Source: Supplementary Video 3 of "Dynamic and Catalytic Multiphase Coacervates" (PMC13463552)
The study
The authors build cell-free droplets by mixing three preformed polymer coacervates (DEAE-dextran/CM-dextran, polylysine/polyaspartate and polyhistidine/polyaspartate) and study how pH affects phase organisation and ester hydrolysis. There are no cells.

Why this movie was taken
It follows a labelled polyanion, CM-dextran, while pH changes. Unlabelled urease (0.2 mg/mL) in the sample makes ammonia from urea (5 mM, added at the edge of the sample to start the reaction), raising bulk pH from about 4.7 to about 6. Single confocal view on a PEGylated coverslip. Green: CM-dextran; red: polylysine; blue: polyhistidine; yellow means green and red overlap. DEAE-dextran and polyaspartate are not labelled. White arrows were added by the authors. 31 frames, about 2 min apart, with a printed clock from 0 to 60 min. Scale bar 10 µm.

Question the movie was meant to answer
Where is CM-dextran relative to polylysine and polyhistidine, and do its location and the droplets' organisation change as pH rises, and if so when and how?

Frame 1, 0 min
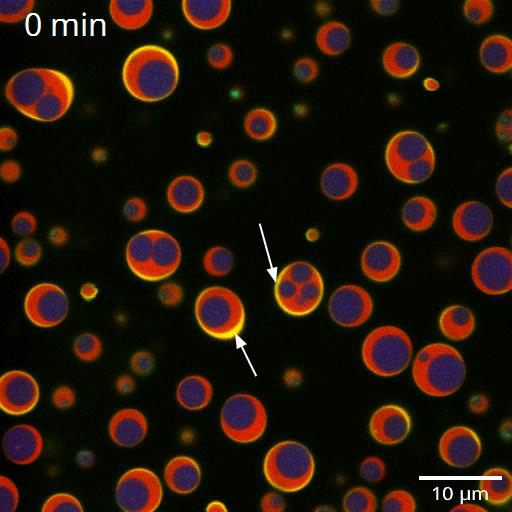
These are cell-free droplets in which oppositely charged polymers condense into coexisting, immiscible liquids. The nesting probably follows interfacial tension, with the phase that has the lowest tension against water lying outermost. Here polyhistidine forms the core and polylysine surrounds it in two layers. The outer layer, a thin rim that thickens to one side into a crescent at the arrowed droplets and several others, is the richest in CM-dextran and also somewhat richer in polylysine than the layer beneath. It is therefore better read as a second polylysine-rich liquid carrying CM-dextran than as adsorbed polyanion. The inner polylysine also holds CM-dextran, at roughly a fifth of the crescent signal; the cores give a weaker signal still, which could be bleed-through. DEAE-dextran is unlabelled; in the companion recording where it is labelled, it is not concentrated in the droplets at this acidic start. Rim strength varies, so CM-dextran is unevenly shared. Some droplets hold two or three separate cores inside one shell, probably because shells merged before their cores did.

Urease will now turn urea into ammonia, which takes up protons and raises the pH from about 4.7 toward 6. Polyhistidine should respond most: histidines in other condensing peptides lose protons gradually over pH 4 to 6 (PMC6884462), whereas lysine stays charged and the carboxylates ionise further. The test is whether this shift in charge balance moves CM-dextran or rearranges the phases.

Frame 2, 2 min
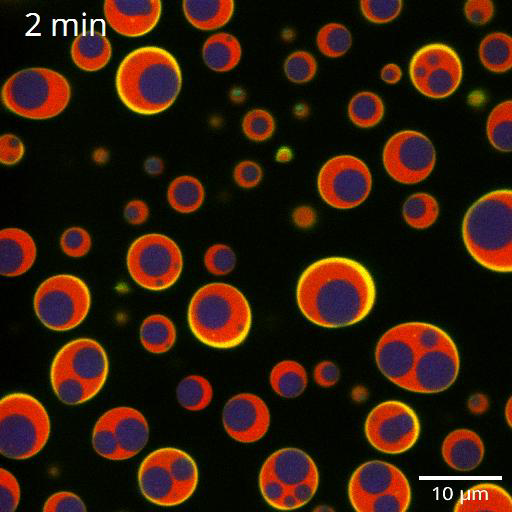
The droplets are coarsening by coalescence, and their architecture is unchanged: polyhistidine is still inside polylysine, with the CM-dextran- and polylysine-rich liquid outermost. Below the formerly arrowed droplets, two neighbours have been replaced by one larger, still oval droplet holding two big cores and one small one, matching the cores they held before. This supports shells merging before cores. Elsewhere, paired cores inside existing shells have become single, so the polyhistidine phase is still fluid enough to fuse within about two minutes.

The arrowed three-core droplet and its neighbours have given way to a large single-core droplet with a thick CM-dextran crescent, probably their merger product, though the event itself fell between frames. Merging reduces surface area and pools the rims, as expected of a wetting liquid layer. Polylysine is brighter in that crescent than in the layer below it, so the outer liquid is itself a second polylysine-rich phase.

Settling could also bring larger droplets into the plane. None of this requires a pH response. CM-dextran holds the same low level in the inner polylysine and shows no new entry into the cores.

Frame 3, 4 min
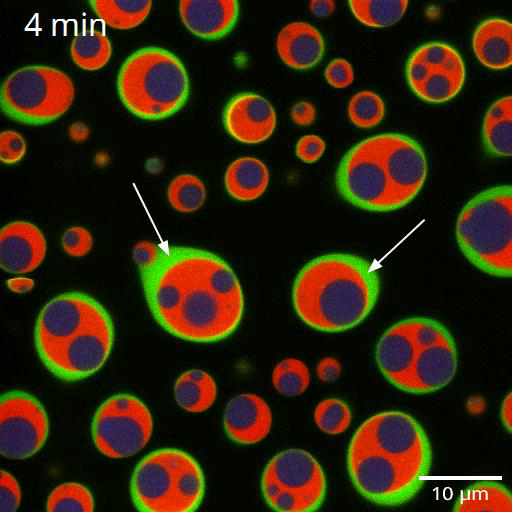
The outermost liquid is changing composition, the first change that coalescence alone does not explain. At 2 min this layer was richer in polylysine than the body beneath; now its polylysine has fallen to about a third of the body's, and it has become a thicker CM-dextran-rich layer or cap, even on droplets with no obvious merger, such as the right-arrowed one. So the second polylysine-rich phase is giving way to a CM-dextran-rich one, which argues against simple adsorption. Rising pH could favour this by ionising carboxylates, so that polyaspartate and CM-dextran compete differently for the polycations. Pairing with DEAE-dextran is a possible part of it, but that polymer is unlabelled here and, in the companion recording that shows it, is barely visible around droplets by this time. Added ions could also contribute, and local pH is not measured.

Polyhistidine stays in discrete cores within polylysine, so my expectation that it would respond most does not hold so far.

Coalescence continues. The left-arrowed three-core droplet probably arose from several neighbours, and its CM-dextran cap now touches a small polylysine droplet with its own core. This suggests that the outer liquid can bridge droplets. Many small droplets still show little or no CM-dextran layer, so it remains unevenly shared.

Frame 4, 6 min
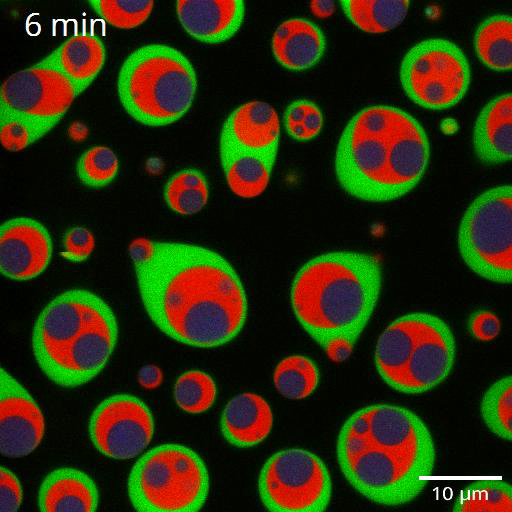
The CM-dextran-rich liquid is expanding and now acts as the outer medium that joins droplets. Its layers thicken even around droplets with no obvious merger, such as the large one near the clock, whose polylysine body has shrunk by roughly a tenth in cross-section. Demixing is now nearly complete: the outer liquid has lost almost all of its polylysine, and the polylysine bodies have lost about half of the CM-dextran they held until 4 min. That release feeds the outer layer but looks too small to account for it, so the phase is probably also gaining polymer or water from solution as pH rises. Unseen mergers or flow from above or below could contribute.

The overlap with polylysine on the upper-right multicore droplet has resolved into a distinct CM-dextran layer, supporting the same demixing.

The bridging suggested at 4 min is now clear: CM-dextran connects formerly separate droplets into a pair and a chain, and the arrowed droplets taper toward small polylysine droplets, as capillary forces would predict. Polylysine compartments stay separate within these bridges and partly protrude, so wetting is still incomplete or not yet equilibrated. Polyhistidine remains in discrete cores, and several small droplets still have little CM-dextran.

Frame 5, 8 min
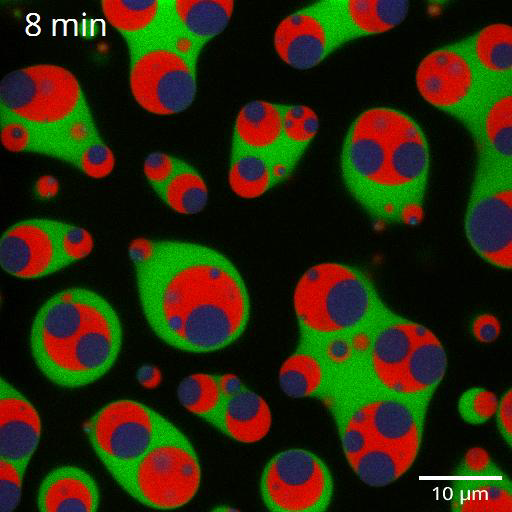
The CM-dextran-rich liquid is now coalescing much faster than the phases it carries, turning separate droplets into shared, multi-compartment clusters. Around the right-arrowed droplet, four large polylysine bodies that barely moved are now joined by one CM-dextran pool, and the small polylysine droplet once pinned at its tip lies inside that pool. Similar joining across the field leaves each polylysine body separate with its polyhistidine cores.

CM-dextran also changes place: rims that encircled these bodies at 6 min have thinned or vanished on their outward faces, while liquid fills the gaps between them. Capillary suction into the concave necks probably drains it there. This retreat makes partial wetting more likely than the incomplete spreading I left open at 6 min, although an unresolvably thin film may persist.

CM-dextran signal is dimmer, consistent with dilution as the phase swells, but bleaching could do the same. Several polylysine bodies show extra tiny polyhistidine spots, possibly new droplets or a focus shift.

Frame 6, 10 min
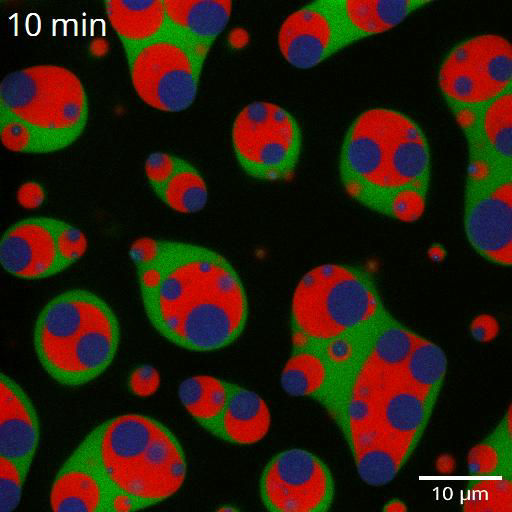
The polylysine bodies are now fusing inside the CM-dextran-rich liquid that brought them together, so coalescence has moved inward by one phase. In the large right-hand cluster, two polylysine bodies have joined into one elongated body holding five main polyhistidine cores, two from one parent and three from the other. The central three-body cluster has already become one nearly round droplet with separate cores. CM-dextran has presumably drained from between these bodies, allowing contact. The larger body may still be relaxing, or may be held elongated by its cores and capillary forces. Polyhistidine fuses last, as at 2 min.

The CM-dextran layer is dimmer but has stopped thickening: around the isolated two-core droplet at left it is thinner, and its total signal in this plane has about halved. This weakens my 8 min dilution-by-swelling explanation; bleaching or loss of polymer to solution fits better.

Several small polyhistidine inclusions, notably in the left-arrowed droplet, look larger. They may be growing or fusing, which would make the extra spots more than a focus shift. The main cores also brighten by about a fifth, the first sign of a polyhistidine response. CM-dextran has now largely left the polylysine bodies, while the cores keep a faint, unchanged signal in its channel.

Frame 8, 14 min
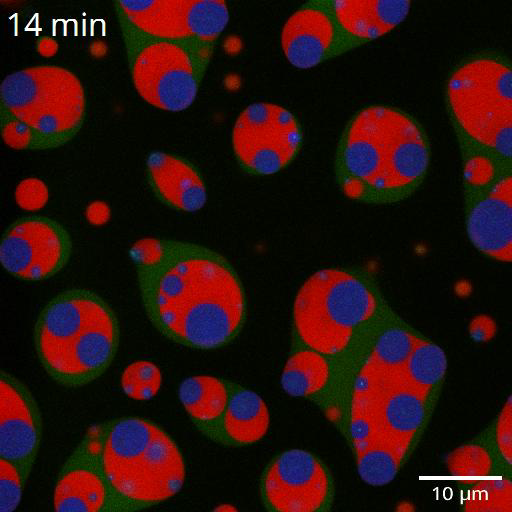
The CM-dextran-rich phase is losing labelled polymer while largely keeping its territory. Its signal falls by about 60 % between 10 and 14 min, yet its layer around the left two-core droplet is about as wide as before, so swelling does not explain the drop. Some small droplets lose nearly all of their coat, which favours escape into solution, perhaps because ammonium and carbonate ions weaken pairing. Exchange with unlabelled polyaspartate also fits: a pH-dependent anion displaces the polyanion of DEAE-dextran droplets in another system (PMC12716314), and faint polylysine signal is rising in this liquid as CM-dextran falls. Bleaching remains possible, although the faint signal of the cores in the same channel hardly changes. The polylysine bodies are now almost free of CM-dextran.

Polylysine keeps fusing inside these pools: pairs at the top and right edges join by 12 min, and a small pair becomes one spindle-shaped body by 14 min. The five-core body stays elongated, so slow relaxation is now less likely than being held by its cores and capillary forces.

Large polyhistidine cores remain separate but brighten by about another fifth, and some tiny inclusions become brighter points. They may be gaining or concentrating polyhistidine as imidazoles lose charge, unless the dye itself responds to pH.

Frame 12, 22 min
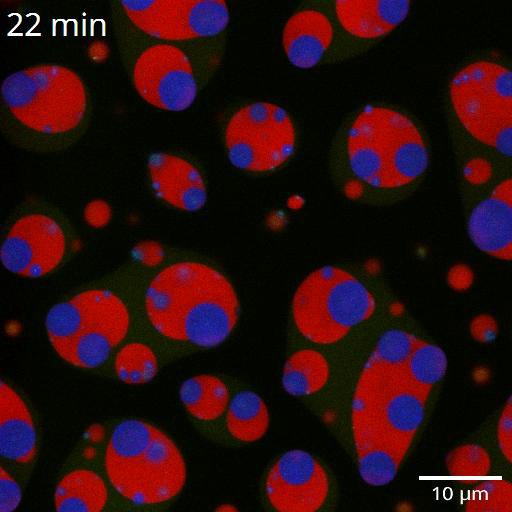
The CM-dextran-rich phase keeps losing label, halving again to a faint haze by 22 min, yet remains a liquid that wets and fuses. By 18 min, the left two-core droplet shares its layer with a small polylysine droplet that had no visible coat at 14 min; by 22 min this pair has joined the neighbouring cluster's pool, while the polylysine bodies stay separate. Liquid therefore persists after much of its labelled polyanion signal is gone, as expected if CM-dextran is escaping or unlabelled polyaspartate is replacing it; bleaching remains possible. The layers around the upper-right and left-edge droplets look somewhat wider, so I was too quick at 14 min to rule out swelling as a contributor.

The liquid has faded so far that the polyhistidine cores, whose weak signal in the CM-dextran channel has not changed, now outshine it there. Some CM-dextran may therefore sit in the cores, unless this is bleed-through; the cores' rising polyhistidine signal without a matching rise in that channel argues against simple bleed-through. Core sizes hold steady as they brighten.

Polyhistidine inclusions in the captured droplet gather on its outward face, away from the shared pool. Many large cores also sit at outer edges, so the simple nesting I proposed at 0 min no longer fits; polyhistidine probably avoids the CM-dextran-rich liquid.

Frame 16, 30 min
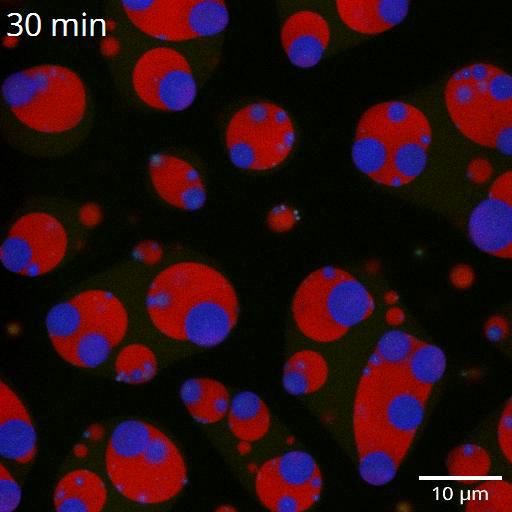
The faded CM-dextran-rich phase is still fluid enough to merge and flow quickly, while the phases inside it have nearly stopped. By 24 min, the lower two-body pair shares its liquid with the droplet below. By 26 min, the upper-right multicore droplet has joined the right-edge cluster: its outward coat has nearly vanished and liquid fills the concave gap, as capillary suction would predict. The joined polylysine bodies stay separate for the rest of the interval, slower than at 8 to 10 min, so some barrier or higher viscosity may delay contact.

In the upper-right body, polyhistidine rearranges with the merger: one large core now lies on the outward face, and small inclusions give way to a larger one at the top, probably by fusion. The other core still lies near the pool, so avoidance of CM-dextran is at most a partial rule.

CM-dextran in the liquid dims by less than a fifth. The polylysine bodies stay nearly free of it, while the cores keep their weak, steady signal in its channel and their polyhistidine signal goes on rising. No phase inversion accompanies the presumed pH rise.

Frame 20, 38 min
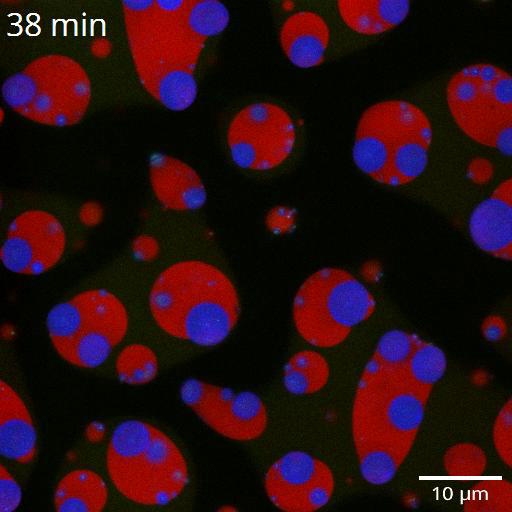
The CM-dextran-rich liquid keeps merging into larger shared pools, and polylysine fuses inside them again, so my 30 min remark that the inner phases had nearly stopped was premature. By 34 min the upper-left droplet's liquid has left its crescent and joined the top cluster, where two polylysine bodies have become one; by 36 min the spindle-shaped droplet has joined the pool below. Between 36 and 38 min the lower touching pair fuses, and its pool joins the right-central cluster.

A long wait followed by fusion within about two minutes favours a barrier, such as a thin CM-dextran-rich film, over high polylysine viscosity. Both fused bodies stay tapered, with unfused polyhistidine cores that hardly moved at their tips; these cores are probably pinned at the outer interface or the coverslip.

In the upper-left body, new polyhistidine inclusions appear on the face toward the pool, further weakening avoidance. CM-dextran in the liquid reaches its lowest level at about 32 min and is slightly higher by 38 min, so its loss has stopped. It stays scarce in polylysine, and the cores remain brighter than the liquid in its channel. Persistent specks, as on the spindle's tip, carry both CM-dextran and polyhistidine signals, possibly a small mixed aggregate.

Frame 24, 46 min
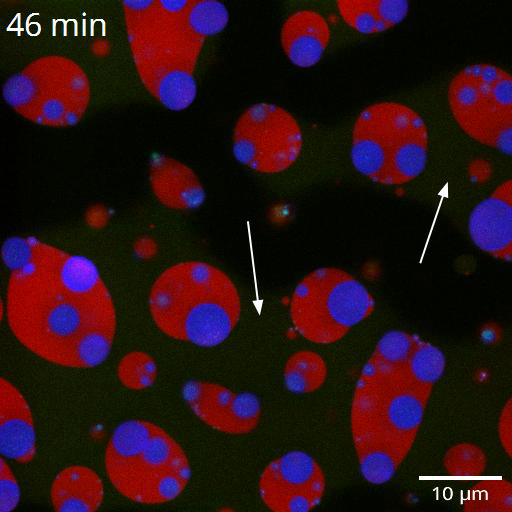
The CM-dextran-rich liquid is joining its separate pools into broad, nearly continuous domains, so the dilute solution is becoming confined between them. By 40 min the left-edge droplet's pool has joined its neighbour, and by 46 min the last channel between the left and lower pools has closed at the left arrow. The isolated upper-middle droplet's coat bridges to the upper-right cluster by 44 min, and its outward rim drains.

Polylysine follows: the left-edge and two-core bodies fuse by 42 min, soon after sharing liquid, so the waiting time varies widely. Their three large polyhistidine cores barely move, supporting pinning at the coverslip while polylysine flows around them. A fourth core, unusually bright in both polyhistidine and polylysine, appears and grows, probably arriving from above, although mixing is possible.

The liquid's CM-dextran signal has turned upward, rising by about 15 % since 38 min as its area spreads. Photobleaching alone cannot give that, so the liquid is probably regaining CM-dextran from solution or from out of plane, unless the dye is brightening with pH. Polylysine bodies stay nearly free of CM-dextran, and the cores' weak signal in its channel is unchanged.

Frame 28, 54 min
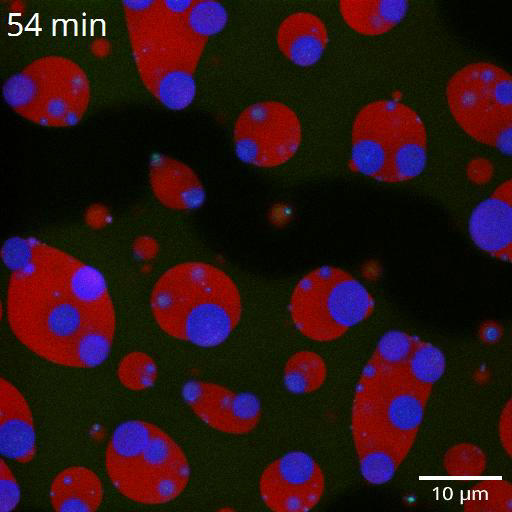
The CM-dextran-rich liquid has made its largest join yet: between 48 and 50 min the gap between the top and upper-right clusters closes, leaving the dilute solution mainly as one winding channel plus small pockets at the upper-right corner and lower edge. Dilute solution is probably draining as the shared liquid reduces its interface. A faint droplet in the right part of the channel, matching the surrounding CM-dextran-rich liquid in both CM-dextran and weak polylysine signal, is gone by 50 min, perhaps absorbed or drifted out of plane.

The large polylysine bodies stay separate, even in shared liquid. Tiny polylysine droplets wander around a larger neighbour for minutes without clearly fusing, so the liquid still flows and contact again seems rate-limiting. Small polyhistidine inclusions become fewer in several right-hand bodies, probably by fusion or movement out of focus. The bright core in the large left body shifts along its edge and loses polylysine signal, consistent with either settling or late demixing.

CM-dextran in the liquid creeps up by about another tenth. It does not enter the polylysine bodies, and the weak signal of the cores in its channel is unchanged; the phase order holds.

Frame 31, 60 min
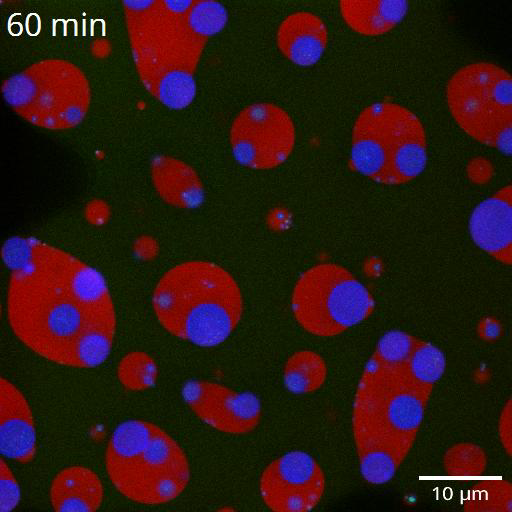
The CM-dextran-rich liquid has become the continuous medium in this plane. Between 56 and 58 min it joins across the dilute channel, leaving left and right pockets, and the dilute area falls from about a fifth of the field to under a tenth. By 60 min the right pocket has filled, while the left one and small corner and edge pockets persist. These sudden joins suggest coalescence and drainage rather than steady growth.

Joining also cleans stranded droplets. One small polylysine droplet loses about half of its CM-dextran overlap once surrounded, revealing polyhistidine specks, and the spindle's tip loses its strong CM-dextran signal. I called that tip a mixed aggregate at 38 min; a trapped CM-dextran-rich coat or cap, drained into the shared liquid, now fits better, though a focus shift could contribute. A speck in the bottom dilute pocket keeps both signals.

Large polylysine bodies and polyhistidine cores stay distinct, while some small inclusions vanish, by fusion or movement. CM-dextran has gone from a rim shared with polylysine to its own liquid, faded, then partly recovered to about 1.5 times its 32 min low. It left the polylysine bodies rather than entering them; whether a little sits in the cores is unresolved. There is no no-urea control, so pH and simple coarsening cannot be fully separated in this movie.

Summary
Oppositely charged polymers form immiscible liquids, probably ordered by interfacial tension. At 0–2 min, polyhistidine cores sit inside polylysine, whose uneven outer rim is a second, slightly richer polylysine phase carrying most of the CM-dextran. By 4–6 min that rim loses its polylysine and becomes a thick CM-dextran liquid, the inner polylysine loses about half of its CM-dextran, and droplets become bridged. Altered competition between polyaspartate and CM-dextran for the polycations is a plausible cause.

At 8 min this liquid pools droplets into clusters, where capillary forces probably drain it into the gaps. Polylysine bodies follow, fusing mainly at 10–14, 32–38 and 40–42 min, while many large polyhistidine cores stay separate. CM-dextran signal falls roughly ninefold from 6 to 32 min without loss of territory, then recovers about 1.5-fold by 60 min as the liquid joins into one continuous matrix in this plane. Polyhistidine cores brighten about 2.7-fold from 6 min with little change in size.

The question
CM-dextran starts in the outer polylysine-rich rim and, more weakly, inside the inner polylysine. It demixes into its own layer at 4–6 min, largely leaves polylysine by 10–14 min, bridges and pools droplets from 6–8 min, and forms a near-continuous matrix by 58–60 min. It never fills the polylysine bodies, and the phases do not invert. Cores show a weak, constant signal in its channel, so exclusion from polyhistidine is not proven. Many cores move to the polylysine edge.

The movie answers location and timing clearly, best at 0, 6, 14 and 60 min. It answers the pH question only partly, as pH was not measured in the frames and there is no no-urea control. A companion recording in which pH is lowered shows the outer DEAE-dextran liquid vanish and two polylysine phases return, which favours pH over simple coarsening.

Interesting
First, many polyhistidine cores become exposed at polylysine edges by 14 min, then hold still at tapered tips while polylysine flows. Interfacial tensions may have shifted, and cores may stick to the coverslip or stiffen. The exposure is fairly certain, its cause is not. The brightening may be recruitment or a pH-sensitive dye. Z-stacks, different coatings, dye calibration and photobleaching recovery would test this.

Second, CM-dextran brightens until 6 min, collapses, then partly recovers while its liquid persists. Recovery means bleaching alone cannot explain the signal. In the companion recording DEAE-dextran accumulates outside polylysine at about 8–14 min, so the liquid may become DEAE-dextran-rich as CM-dextran is diluted or exchanged for polyaspartate. These are separate samples, and this is a guess. Labelling CM-dextran, DEAE-dextran and polyaspartate together, supernatant measurements and dye calibration would test it.

Third, polylysine bodies can share CM-dextran liquid for many minutes, then fuse within about two. A thin separating film may delay contact. I am moderately confident in the delay, less so in the film. Faster three-dimensional imaging and varied salt or viscosity would test it.

